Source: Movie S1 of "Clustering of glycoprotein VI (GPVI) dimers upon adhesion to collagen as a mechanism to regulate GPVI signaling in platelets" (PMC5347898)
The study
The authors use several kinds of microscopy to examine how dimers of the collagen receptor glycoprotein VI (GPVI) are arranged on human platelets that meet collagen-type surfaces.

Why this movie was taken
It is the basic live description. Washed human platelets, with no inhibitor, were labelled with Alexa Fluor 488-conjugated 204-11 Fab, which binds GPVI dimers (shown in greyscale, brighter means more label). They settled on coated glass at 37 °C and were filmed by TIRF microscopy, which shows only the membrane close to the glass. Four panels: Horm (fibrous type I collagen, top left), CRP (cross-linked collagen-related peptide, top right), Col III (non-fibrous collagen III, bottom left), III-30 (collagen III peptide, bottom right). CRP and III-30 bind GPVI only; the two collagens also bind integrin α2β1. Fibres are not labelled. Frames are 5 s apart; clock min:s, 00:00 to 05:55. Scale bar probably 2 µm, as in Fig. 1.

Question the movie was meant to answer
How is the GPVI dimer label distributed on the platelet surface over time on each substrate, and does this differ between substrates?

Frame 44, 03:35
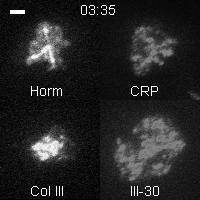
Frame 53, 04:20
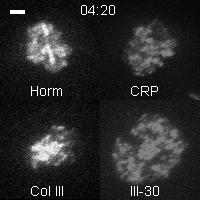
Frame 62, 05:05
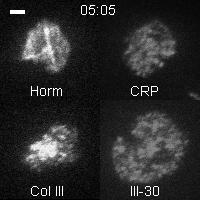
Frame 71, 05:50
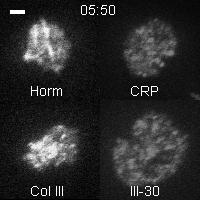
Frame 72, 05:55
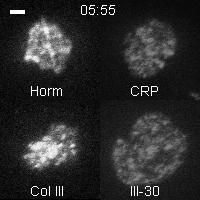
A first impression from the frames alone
The left arm is sharp when it is the cell edge and fades when the sheet extends past it. Frames: at 03:35, 04:10, 05:05, 05:40 and 05:55 the bright arm borders dark, unlabelled glass along its lower side, often with a concave notch between it and the lower body. At 04:20 and 05:20-05:30 membrane occupies that corner and the arm is blurred or gone. When the notch reopens at 05:35-05:40 the arm is back. Inference: the arm may be a tensed, folded or tightly pressed free edge strung between two anchors, not a fibre gripped and released. A fixed fibre should stay bright, or brighten, when more membrane covers it. This would separate the left arm mechanistically from the central line, which stays visible inside the contact. Against this, a fibre lying by chance at the margin could look the same.

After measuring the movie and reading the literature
Bright platelet arm probably follows a collagen fibre
In one spreading platelet a bright line at the lower left flickers, but it is equally often bright with and without cell membrane beyond it, and the paper's own image shows a collagen fibre running close to the same path.

Limits first: this is one platelet, without membrane dye, labelled collagen or another movie, so cause and repetition are untested, and my overlay control did not come out cleanly.

A human platelet spreading on Horm collagen carries an inverted V of GPVI-dimer label. The first reader proposed that its left arm is bright only when it is the cell's free edge, and so may be a tensed or folded edge.

The flicker is real. The outer arm stands out at frames 44, 54 and 59-60, is nearly lost at 65-67 and returns strongly at 68-69. The central line is steadier in the same frames, which argues against a global focus or exposure change.

The edge rule fails. The outer arm is strong in 5 of 11 frames with the corner below it covered and in 8 of 18 with it open; a second criterion gives 6 of 11 and 10 of 18. At the return, coverage was still 0.45-0.47, so the notch had not reopened; at frames 55-56 it was largely open (0.16-0.17) and the arm was weak. Against my reading, the inner half does lose contrast with coverage (-0.45, p 0.03 at one threshold, p 0.14 at two; -0.60 and -0.63). That trend vanishes when brightness is divided by the cell median, so it may come from the flank, but a minor edge effect is not excluded. Earlier the inner arm was a ridge with membrane on both sides, and the cell rim in general is not bright.

The source paper supplies most of the answer. Fig. 1Aii, DIC of this platelet, shows a fibre traced by the authors that enters from the left, dips and rises to the central fibres, and the text says clusters lie along the fibre. With hand-read coordinates one shift of about 0.6 um places both left and right branches on bright ridges. But with no shift the left branch fits poorly (0.11 against 0.54), and 4 of 71 rotated or mirrored copies fit at least as well when shifted freely. The identification therefore rests on the DIC, the shared shape and junction, and the stable arm position, rather than on that score.

Best reading: the arm marks a collagen fibre near the margin (85%), which the first reader listed as the alternative. GPVI lines on fibres are also reported elsewhere. Why label there was briefly lost once is unknown. Changing close contact is my inference; the reported contact oscillations belong to an earlier, filopodial stage.

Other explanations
1. Tensed, folded or pressed free edge with no fibre: for - several sharp frames near the margin, weak covered f65-67, inner-half trend; against - strong in 5 of 11 covered against 8 of 18 open frames, return at f68-69 without reopening, early interior ridge, fibre in DIC, no bright rim elsewhere (sector means 0.69-0.93 x median). 6%.
2. Fibre plus an edge effect (margin hung up on the fibre adds membrane or dimers): weakly for - inner-half contrast trend; against - none in ridge/median or frame differences. About 15%, as an addition.
3. Fibre moved or lifted in the TIRF field: ridge shifts of 1-2 px do occur; untested. 15% as cause of flicker.
4. Global focus, bleaching or exposure change: central line is steadier in the same frames. 5%.
5. Flank brightness: changes in neighbouring membrane alter contrast and probably give the inner-half trend; outer f65-66 loss is also in ridge/median (1.01, 0.95), so it is not all of the flicker.

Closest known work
Nearest: PMC5347898 (source, opened): same platelet, label follows traced fibres; does not report the flicker. 
PMC9804350 (opened, passages): GPVI 'enriched at visible collagen fibers, forming long bright clusters' under flow; no margin dynamics. 
PMC5838801 (opened, passages): GPVI binding along Horm fibres, confocal stills. 
PMC4167701 (opened, passages): fibroblast filopodia shaft adhesions depend on local lamellipodium advance and retraction; different cell and receptor. 
PMC7281675 (opened, passages): platelets on collagen IV show contact oscillations of about 5-10 s, but restricted to the early filopodial stage, so only a loose precedent for flicker in a spread sheet. 
Left as new: only the brief loss and return of label on one fibre stretch in one platelet.

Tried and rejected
Margin-distance measure, whole arm f44-72: -0.10 (p 0.64); outer half +0.32 to +0.40 and +0.47 to +0.48 (not significant, opposite to the claim); inner half -0.63 (flank) but -0.20 (median). In f20-43 distance and brightness rise together, as expected of a cell still growing over the region, so not used. Distance was blurred and capped at 12 px; replaced by fixed-corner coverage at three thresholds, then by counts at two cuts. Counts depend on the thresholds chosen but agree. Ridge search sometimes picked other membrane (offset -3 at f50, 57, 64, 65, 67); a check limited it to +/-1 px. Rotated and mirrored overlay control came out non-selective: 4 of 71 at or above the true curve.

